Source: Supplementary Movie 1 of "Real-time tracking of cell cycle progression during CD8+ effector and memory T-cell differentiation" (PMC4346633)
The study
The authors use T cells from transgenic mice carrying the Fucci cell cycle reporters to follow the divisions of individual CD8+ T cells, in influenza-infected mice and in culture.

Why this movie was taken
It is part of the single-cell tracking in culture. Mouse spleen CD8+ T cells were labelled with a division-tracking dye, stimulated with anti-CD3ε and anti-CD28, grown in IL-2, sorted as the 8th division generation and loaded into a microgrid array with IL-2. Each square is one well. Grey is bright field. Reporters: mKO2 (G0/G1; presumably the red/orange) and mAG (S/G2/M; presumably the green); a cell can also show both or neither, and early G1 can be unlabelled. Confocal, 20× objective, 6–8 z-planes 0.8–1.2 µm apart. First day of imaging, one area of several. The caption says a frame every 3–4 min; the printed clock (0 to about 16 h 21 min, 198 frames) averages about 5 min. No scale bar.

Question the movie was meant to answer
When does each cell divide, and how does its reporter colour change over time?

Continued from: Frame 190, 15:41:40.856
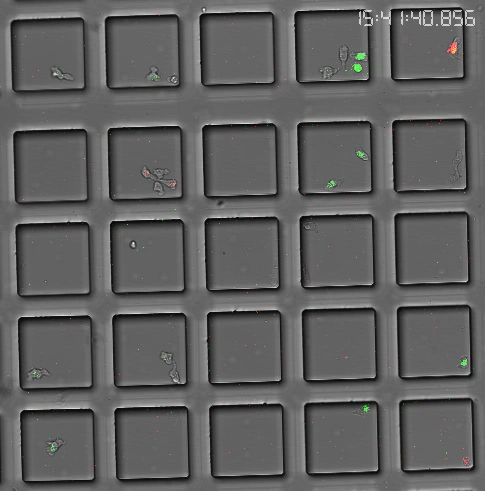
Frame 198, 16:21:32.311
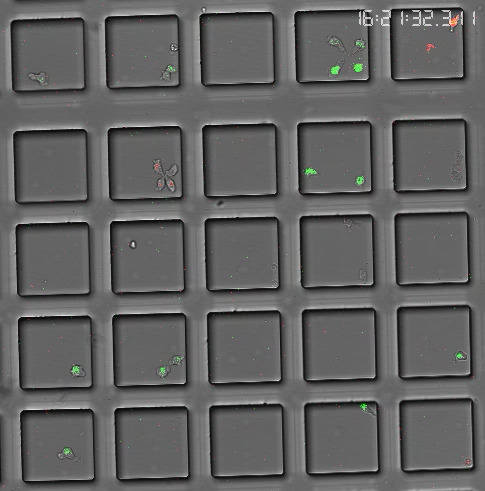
The cells end the recording in interphase, with no new division, but the youngest families keep advancing. In the upper well, both daughters born near 11 h 13 min show clearer mAG, and both fourth-row sisters carry it too, so S-phase entry about 4–7 h after birth looks firmer. The first fourth-row cell also regains bright mAG, confirming that its dimming was focus. Three of the four second-row cousins now show mKO2, so this family is mostly in G1, its tails meeting at the centre. The end-well daughters flicker with faint mKO2 from about 15 h 56 min, near the usual delay but not sustained. The third-row pair remains essentially blank after more than 2.5 h.

An mKO2-positive body separates from the top end-well cell by 15 h 46 min. It is an irregular crescent with no clear cell outline of its own, and there was no mAG-filled rounding or blank newborn phase, so a shed fragment is likelier than a daughter. The long-rounded upper cell never divides or moves off, keeping its mAG to the end; arrest and death with retained reporter both remain possible.

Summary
Activated CD8+ T cells, kept in IL-2 after about eight divisions, cycle out of step while crawling through their wells. The Fucci reporters follow opposing protein destruction: mKO2-Cdt1 accumulates in G1 and is cleared around S-phase entry, while mAG-Geminin rises through S/G2 and is lost late in mitosis. For nine hours, cells cleared mKO2 and gained mAG without any division. Seven cells then divided, losing mAG at about 9:13–9:23, 9:33–9:43, 11:10, 13:15, 13:32–13:37, 14:15 and 15:05. Before dividing, each became a broad circle filled with mAG, consistent with nuclear envelope breakdown. Newborns were blank. mKO2 became visible about 50–60 min later in three families, after more than 2 h in the fourth-row family, and not by 2.5 h in the third-row family. The oldest families probably entered S phase 4–6 h after birth. Some cells did not cycle: two stopped crawling in the first two hours and shrank to inert bodies, one after blebbing, and one round mAG-positive cell never divided.

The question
The movie answers it partly. Division times are clear for seven cells, to within 5–10 min, because reporter loss precedes or coincides with two visible daughters. The order is mAG, blank, mKO2, usually an overlap of both, then mAG. The second-row family shows it best: the mother is mAG-positive at 4:49, her daughters blank at 9:58, double-positive at 13:12 and mAG-only at 16:21. Four divisions can be dated back to mKO2 loss, giving S/G2/M of roughly 8.5 h (third row), 8.5–11.5 h (the second-row pair) and up to 12.5 h (second-row end well); another cell was mAG-positive for at least 11 h. These are slow beside the under-6 h cycles that CD8+ T cells can reach (PMC13458459). No daughter divided again, so no complete cycle was measured. Focus changes and weak signal blur phase boundaries; mKO2 is brighter in G0 than in cycling G1 in Fucci mice (PMC3774768), but this movie has no G0 reference for brightness.

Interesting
One upper-well cell crawls until about 3:15, then rounds up and stays parked with undiminished mAG for 13 h while a wellmate divides. It could be arrested in G2 or mitosis, endoreplicating, or dead with its reporter no longer turned over. I am sure it stalls, but not why. A viability dye and live DNA dye, with later γH2AX and phospho-histone H3 staining, would test this.

Reporter overlap varies widely: about 2 h in the older second-row daughters, about 3 h in a fourth-row cell, 5–6 h in the upper-well companion, and about 10 h in the top end-well cell, whose mAG then falls while mKO2 stays high. Slow Cdt1 destruction or stalled S-phase entry could explain this. Confidence is moderate, since focus and reporter levels contribute. Combining Fucci with a PCNA reporter or EdU pulse would show when replication starts.

Tails of relatives touch repeatedly after division, and those of a four-cell second-row family converge centrally at 16:21; the companion movie of this study shows a similar rosette of newborn cells. Lasting bridges or adhesion could keep relatives together. Kinship is not required for contact, however: in the second top-row well a live cell's tail stays fixed to a dead wellmate for hours, from about 11 h to 14:15. The contacts are clear, their function a guess. LFA-1 blockade and membrane or midbody labels would separate these, with random pairs of unrelated cells as controls.

